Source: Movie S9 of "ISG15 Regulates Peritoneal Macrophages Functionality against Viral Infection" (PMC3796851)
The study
The authors compare cells from wild-type (ISG15+/+) and ISG15 knock-out mice, test how they respond to viruses and take up particles, and use drugs to ask whether the PI3K/AKT/mTOR signalling pathway is involved.

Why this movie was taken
It is one of a set filming bead uptake under different drug treatments. Resident peritoneal macrophages from ISG15+/+ mice were treated with type I interferon (100 units/ml, 16 h), then with rapamycin, an mTOR inhibitor (100 nM, 1 h), and given 1 µm green fluorescent latex beads (10 or 20 per cell; the paper gives both). Green shows the beads; grey is the transmitted-light image of the cells. Single panel, live confocal microscope. The printed clock runs from 0 to 1 h 55 min over 24 frames, so about 5 min apart (the methods say 10 min). Scale bar 50 µm.

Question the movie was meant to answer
Do rapamycin-treated macrophages take up the beads, and how does the number and position of beads relative to the cells change over about 2 h?

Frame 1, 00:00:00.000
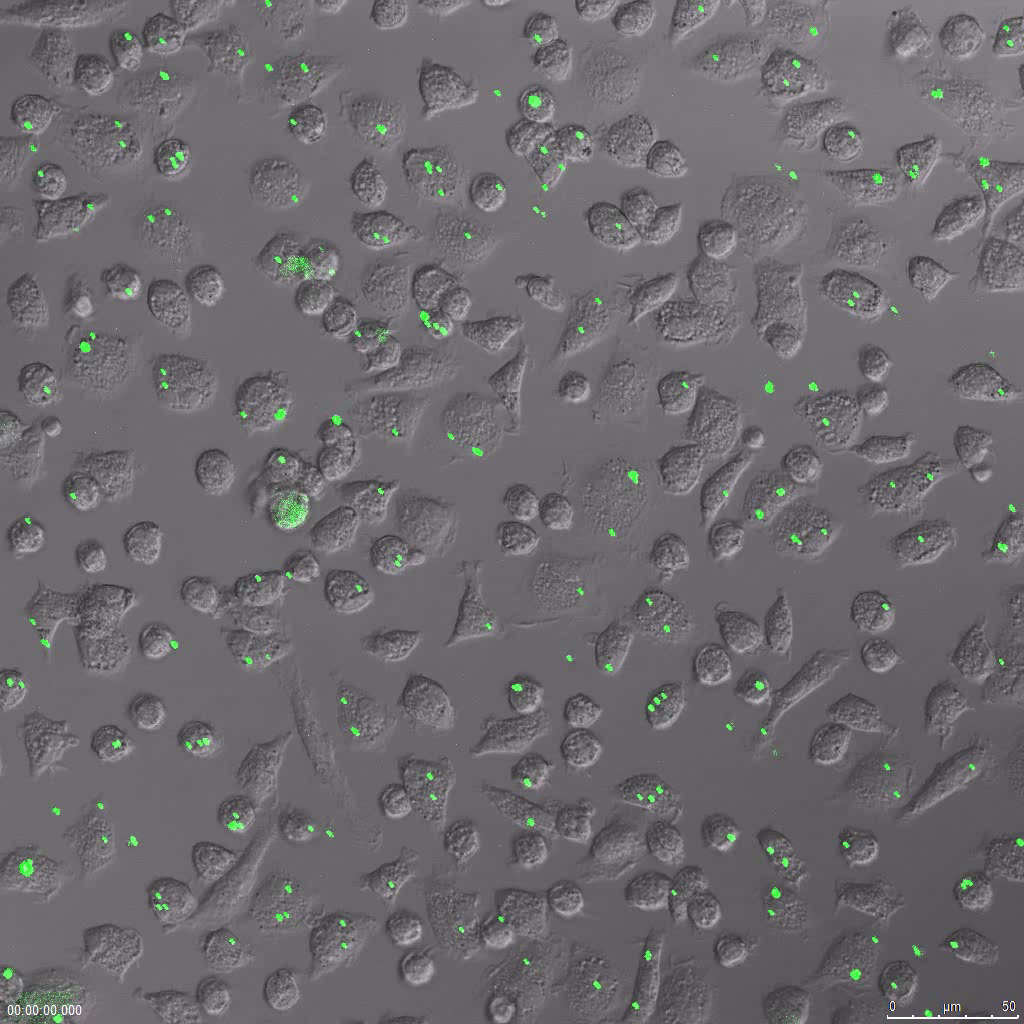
These are resident peritoneal macrophages, the phagocytes that clear particles and microbes from the abdominal cavity. Some are round and loosely spread, while others are flattened with granular cytoplasm or drawn out into elongated shapes, so the population differs in how firmly it grips the substrate. In macrophages generally, uncoated latex beads are bound largely by scavenger-type receptors. Actin then pushes membrane around the particle, PI3K helps close the cup, and the phagosome moves inward.

Interferon pretreatment should have induced ISG15 and other interferon-stimulated genes. Rapamycin mainly blocks mTORC1, downstream of PI3K and AKT, so the experiment asks whether engulfment needs that lower branch. If it does not, beads should keep accumulating on and in cells.

At clock zero, contact has already begun: many macrophages carry one to four beads or a small clump, many carry none, and only a few beads lie free between cells. That is well below the 10 or 20 supplied per cell, so many beads are probably still suspended above the focal plane. A single plane cannot separate beads stuck to the surface from beads inside. A few cells show diffuse, speckled signal rather than discrete beads, possibly autofluorescence of damaged cells or out-of-focus beads, and should not be counted as uptake.

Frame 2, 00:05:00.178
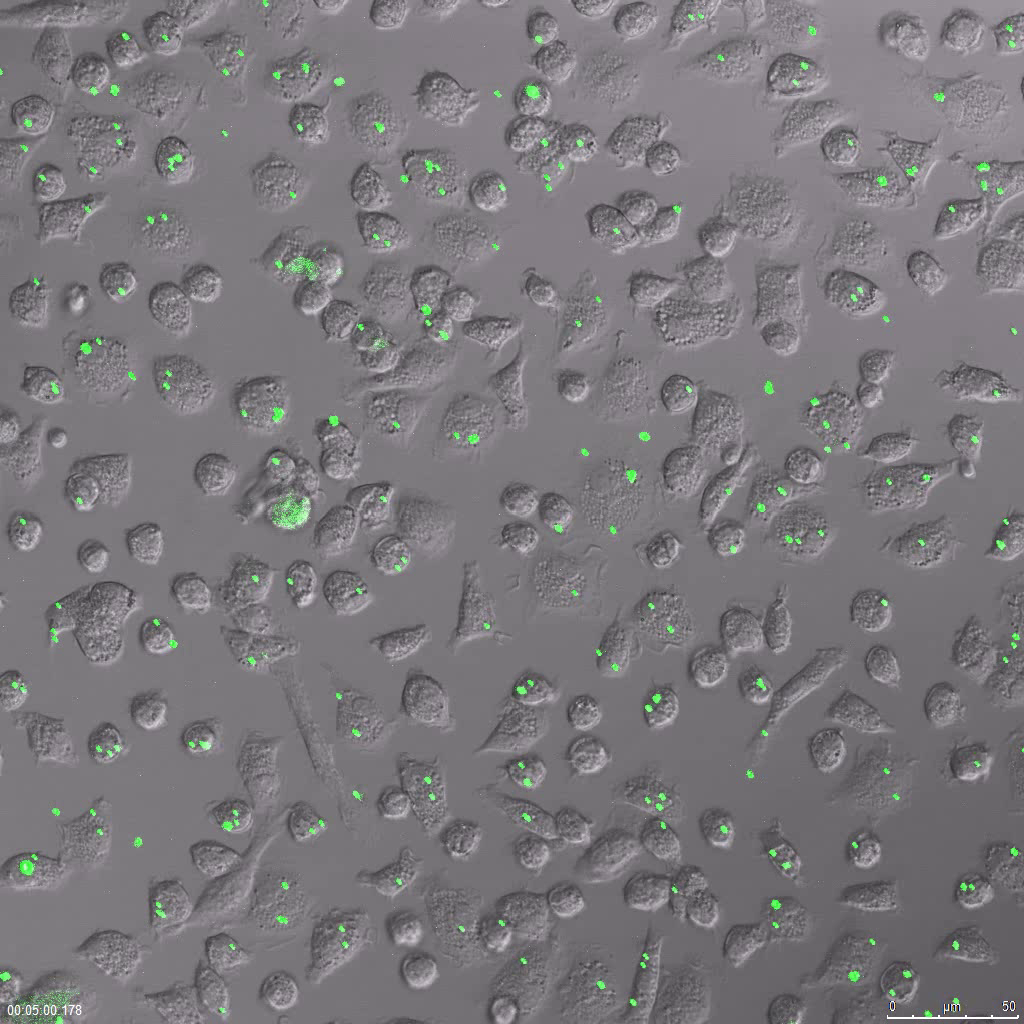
The macrophages keep capturing beads, so one hour of rapamycin has not abolished binding. Several bead-free cells now carry one, including small round cells and a neighbour of the cell holding three beads. Most beads already on cells stay with them, suggesting firm attachment or enclosure, though this plane cannot tell which. The gain is modest, usually a bead or two per cell.

Free beads disappear from some gaps and appear in others, which fits the earlier idea that suspended beads are still settling and drifting into reach. Supply may therefore limit capture as much as the cells do.

The cells are also remodelling their actomyosin and adhesions. One long, bead-carrying spindle cell has pulled its body into a compact shape around its bead-bearing end, and an oval cell has rounded up, bringing its row of beads into a tight group. That regrouping probably reflects the shape change and need not mean inward phagosome transport. Motility evidently persists under the drug.

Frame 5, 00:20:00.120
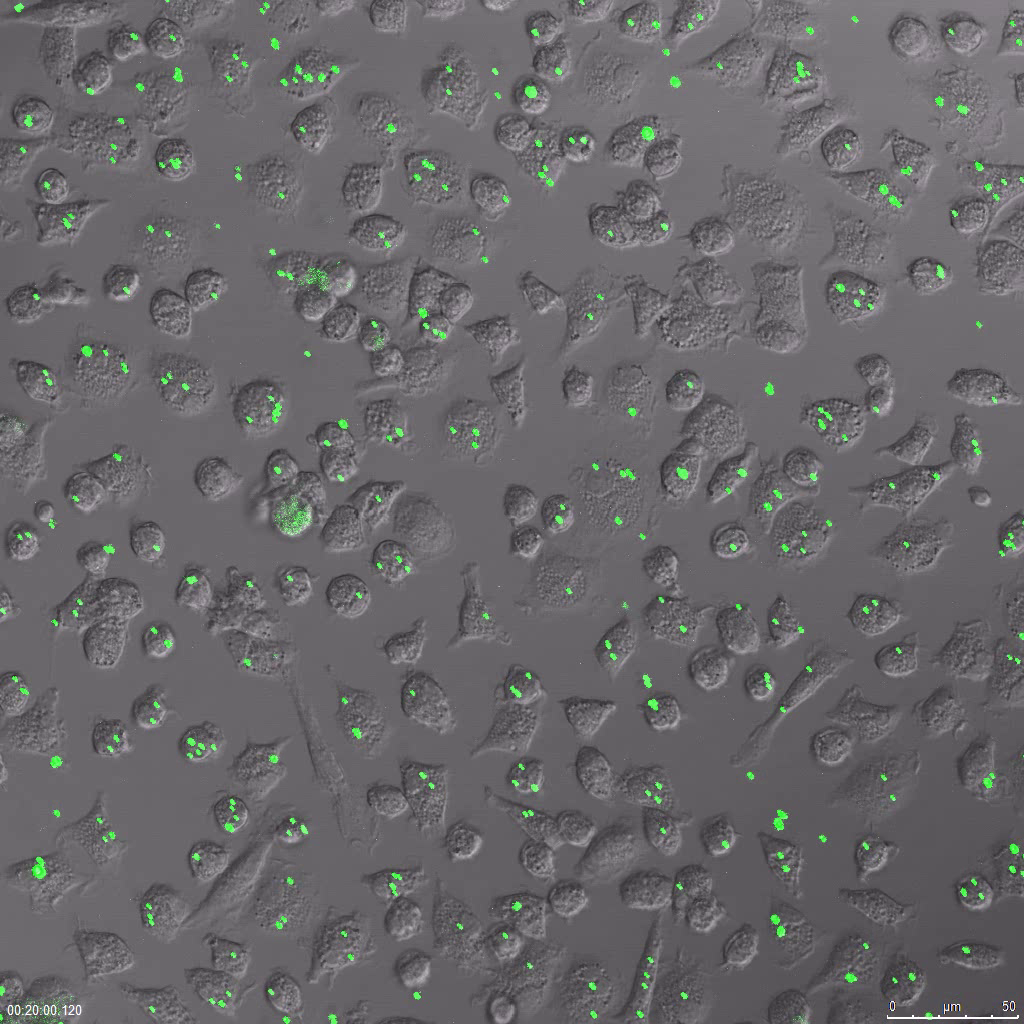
The rapamycin-treated macrophages keep gaining beads and beginning to gather them, so mTORC1 inhibition has not stopped capture over these 15 minutes. One bead-free cell acquires a large clump by 10 minutes and holds it while changing shape. Elsewhere a clump goes from a cell's margin to within its outline, and a single bead moves from between two cells onto the lower one, which then spreads. That inward shift fits engulfment, though retrograde surface flow or membrane advancing under the bead would look alike.

The long spindle cell gives firmer evidence of transport: its bead travels from the tail toward the body, roughly 10 µm mostly in the last 5 minutes, while the tail stays extended. Actin flow or, if the bead is inside, microtubule motors could carry it.

A new clump lands on bare substrate, supporting continued settling. Yet a bead just beyond that tail stays put and uncaptured, so uptake depends on chance contact as well as supply.

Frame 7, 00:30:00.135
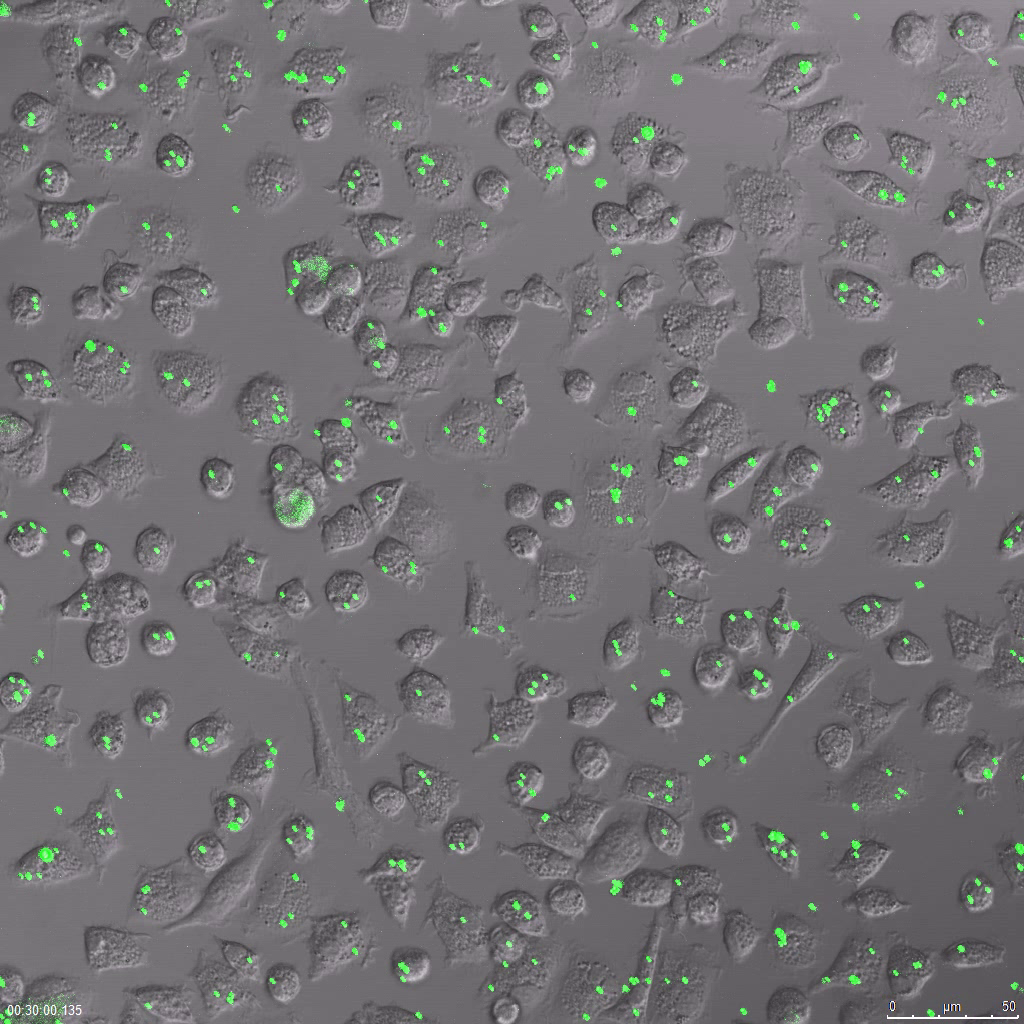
The macrophages are still capturing beads and drawing some inward, so the rapamycin-treated cells remain active at half an hour. A round cell below the speckled cluster, bead-free until 25 minutes, now carries beads, and a previously bare cell in the upper field has several.

Direct contact is also clearing the substrate. The clump that had settled beside a bead-bearing cell meets its edge by 25 minutes and lies within its outline by 30. The bead beyond the spindle cell's tail has now moved to the tip, so its earlier stillness was only temporary; whether it is bound is unclear.

On one broad, flat cell, scattered beads become a denser group near its centre. Some of these are new arrivals, but the regrouping fits actin-driven surface flow or inward phagosome transport. Cells also keep spreading and rounding.

Capture remains uneven: several cells stay bead-free, and a large clump has newly appeared against another cell's edge, so supply continues. Engulfment itself remains unproven in this plane.

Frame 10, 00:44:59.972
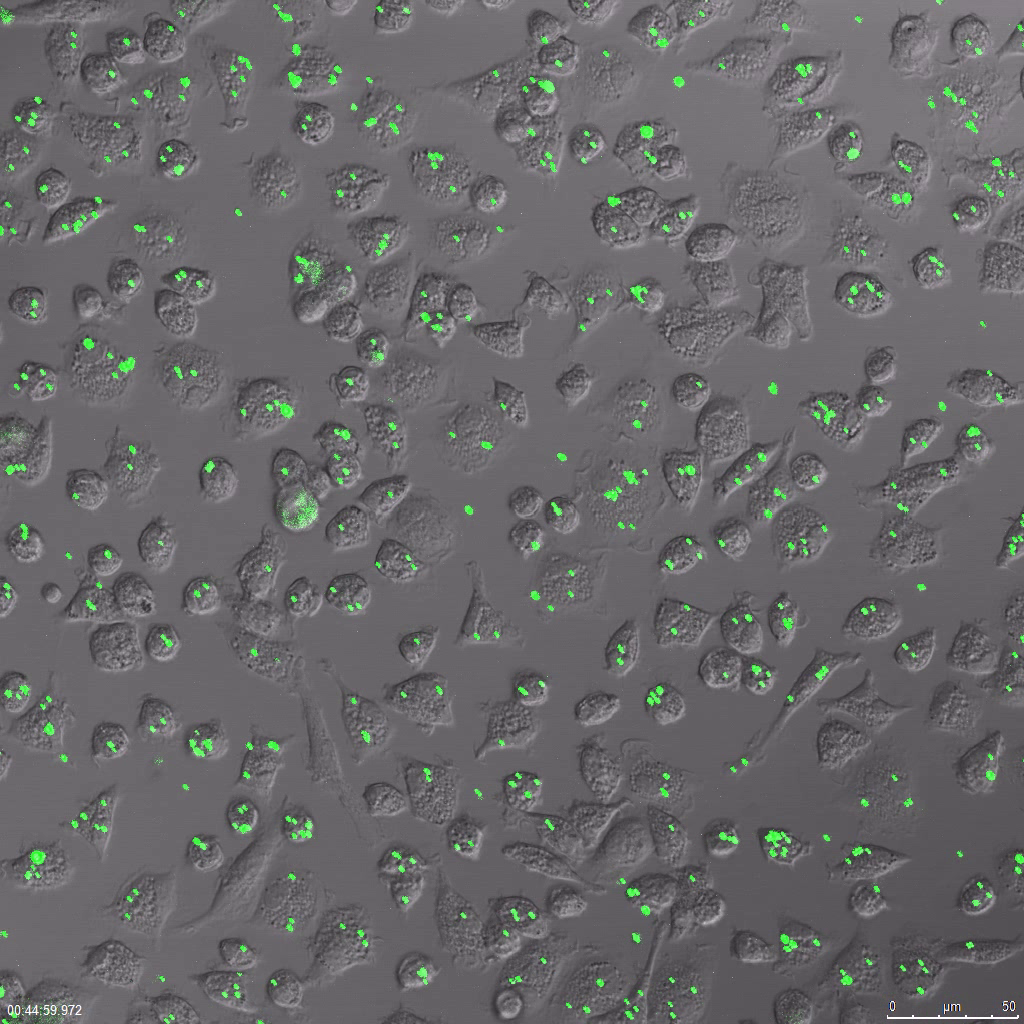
The rapamycin-treated macrophages keep loading beads at 45 minutes, and several formerly bare cells have joined in. A small round cell in the central trio picks up beads by 35 minutes and keeps them. An oval cell below and to its right goes from none to one at 40 minutes and three at 45.

Capture and inward transport now look separable. On the spindle cell, the bead that had left the tail has stalled for 15 minutes, and the tail-tip bead, now joined by a second, stays there. Beads near the opposite, broader end gather several micrometres inward, so carriage is local and intermittent, perhaps driven by actin flow.

One heavily loaded cell rounds up as its end clump spreads into separate beads across the body. That could reflect shape change or separate enclosure.

Several clumps on bare substrate have not moved, probably stuck there, so they await a cell's arrival. Internalisation remains unresolved.

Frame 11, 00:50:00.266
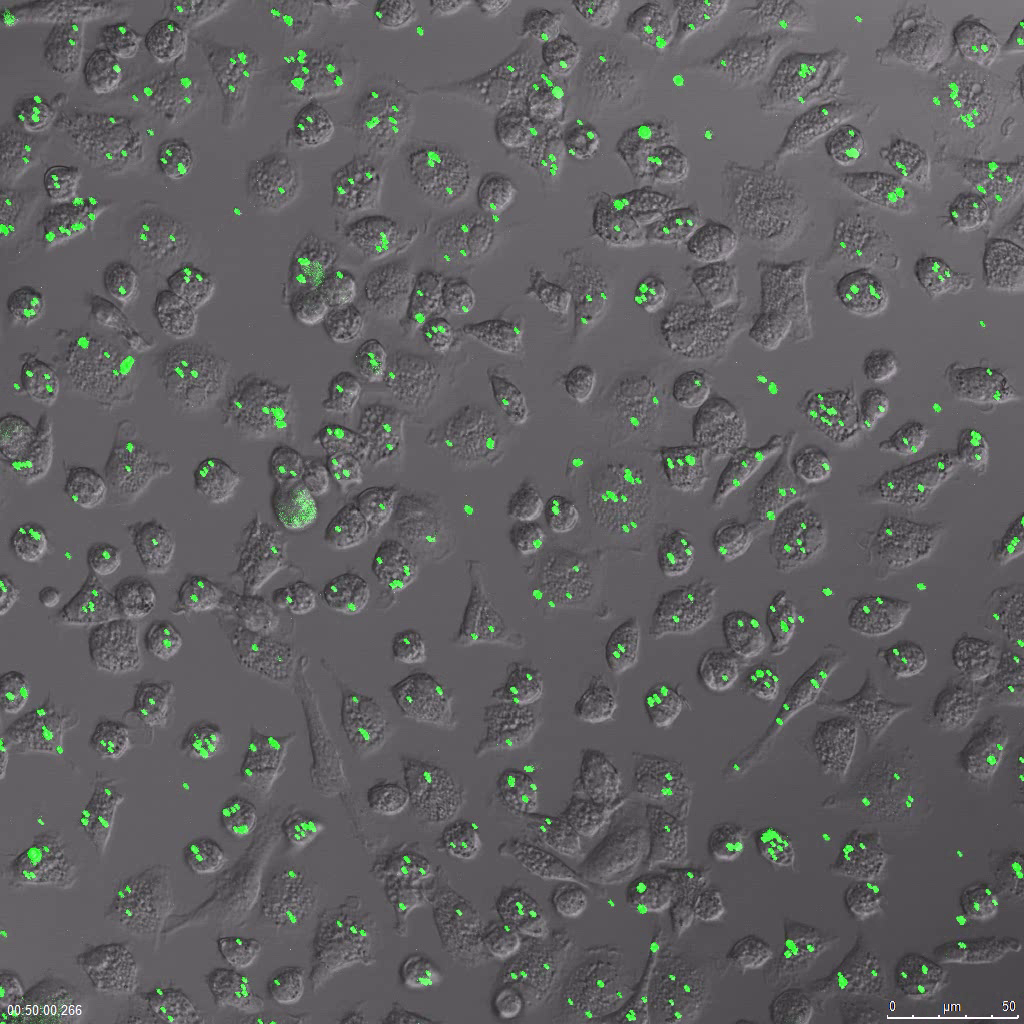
The rapamycin-treated macrophages are still loading beads at 50 minutes, and new beads keep landing on cells that already carry some. The bead-laden spindle cell near the upper left gains clumps along its margins, and a rounded cell below the bright speckled one gains a cluster at its edge. A very flat, bare neighbour acquires its first clump. These peripheral positions suggest recent binding, with any engulfment still to come.

On one compact round cell, a tight clump opens into separate beads. Membrane flow or individual phagosomes could separate them, as could simple loosening.

Motility and capture are not tightly linked: a bare round cell stretches into a spindle within five minutes yet picks up nothing. On the long spindle cell, only one bead remains at the tail tip and another lies partway up the tail, probably carried inward, though its identity is uncertain.

New clumps on bare substrate show that supply has not run out.

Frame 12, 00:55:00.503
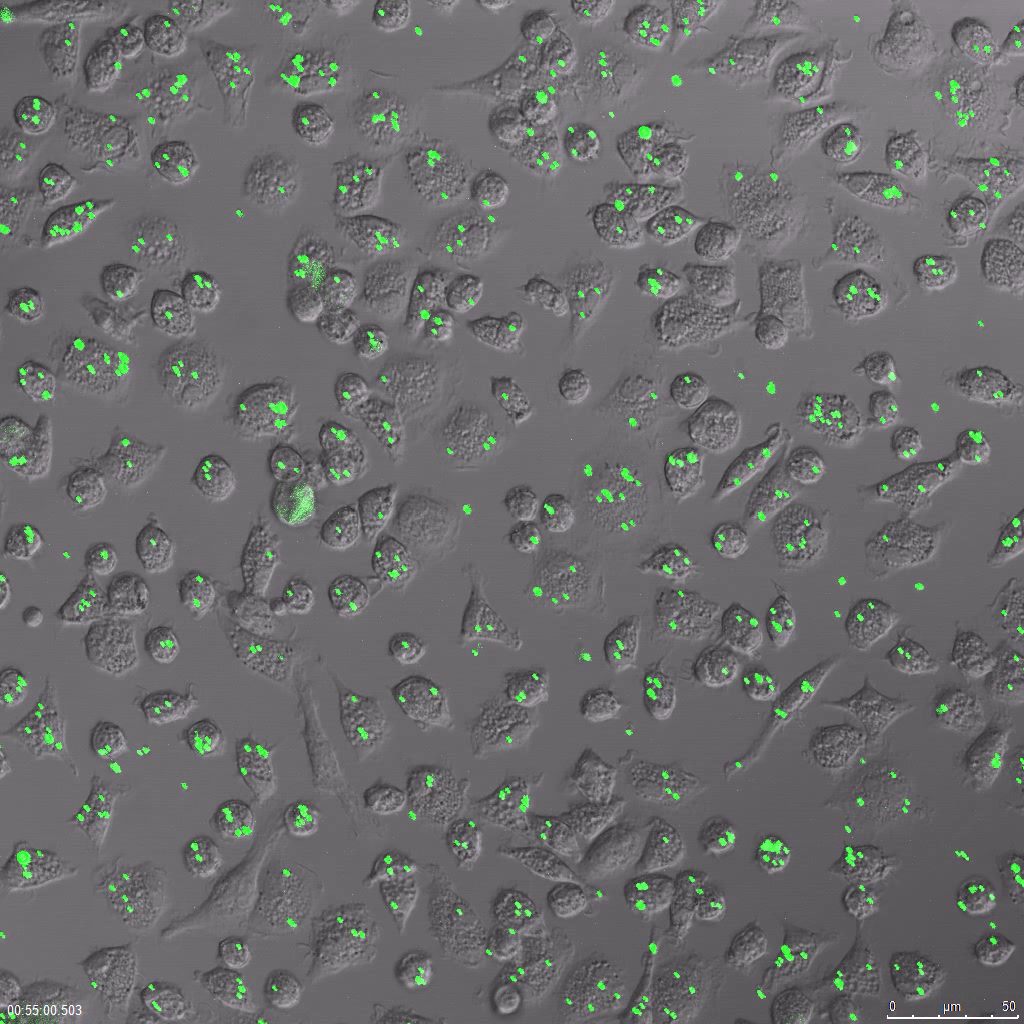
The macrophages now seem to be covering beads they caught earlier, by moving their own edges as well as by drawing beads inward. One round cell in the centre held a clump at its upper margin. It has elongated past those beads, which now lie within its outline. A rounded cell nearby, with a clump just outside it, has spread and probably picked that clump up at its new edge. Both fit actin-driven protrusion, so rapamycin has not blocked this reshaping, though membrane lying over or under a bead would look the same.

Binding continues: a broad, very flat cell that was bare gains two beads near its margin, and a round cell gains a clump. On the long spindle cell, two beads at the tail's base have closed into a pair, while the tail-tip bead stays put. One free clump has moved about 4 µm toward a flat cell, by drift or perhaps thin protrusions.

Elsewhere a flat cell's only bead has vanished, through detachment or loss of focus, so overlap with a cell cannot be counted as uptake.

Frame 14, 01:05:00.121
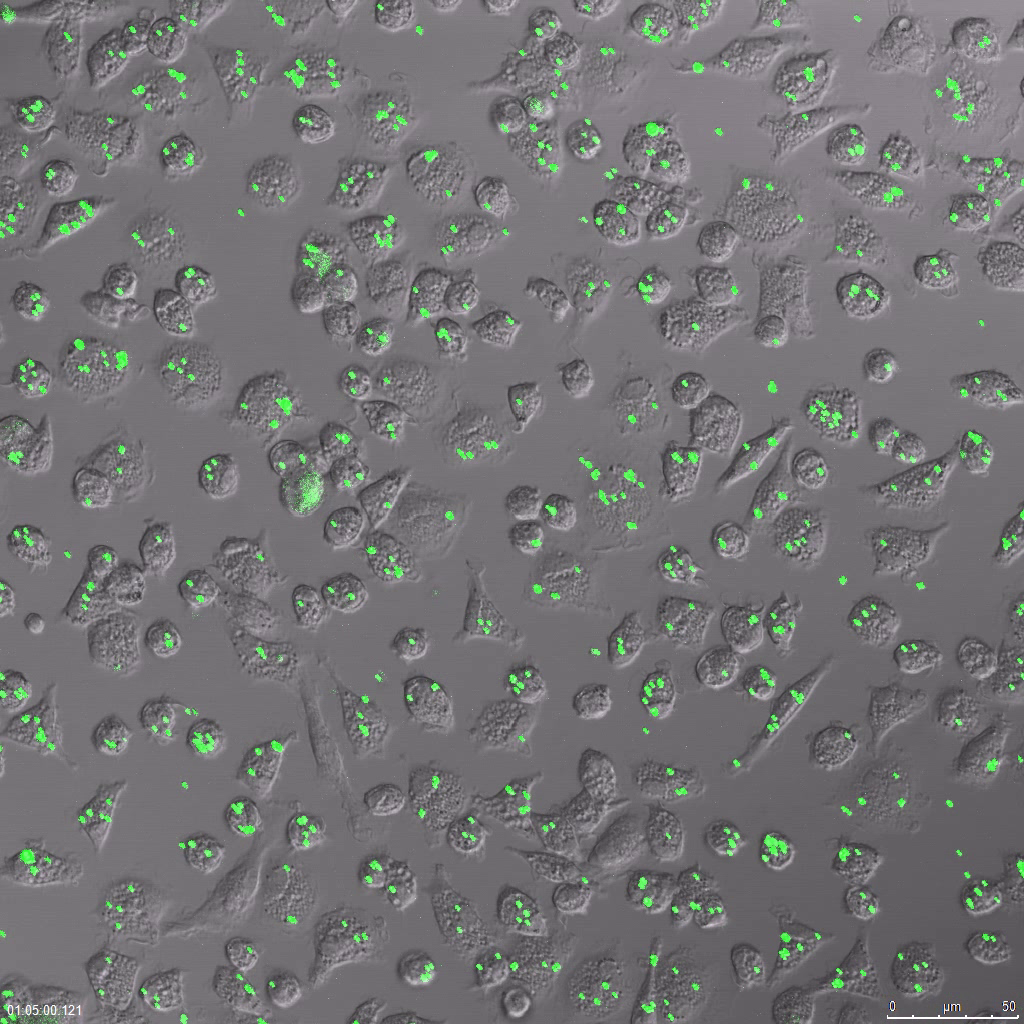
At just over an hour, the rapamycin-treated macrophages are still reaching out to beads on the substrate, so their protrusive machinery remains active. A bare flat cell gives the clearest case. The clump just beyond its margin barely moved for five minutes, but now lies within the widened cell outline, about 7 µm closer to its centre. Spreading followed by actin-driven retrograde flow would explain this, perhaps as an early step toward engulfment. In the upper field, a free clump shifts several micrometres and ends up on the slender process of an elongated cell. The process may have caught and pulled it, though drift into contact is possible.

Attachment need not lead to prompt inward movement: a broad flat cell now has a string of beads at its edge, and the spindle cell's tail-tip bead stays put while its body fills toward it. New free beads show continued supply, while other clumps remain uncaptured. Internalisation is still unresolved.

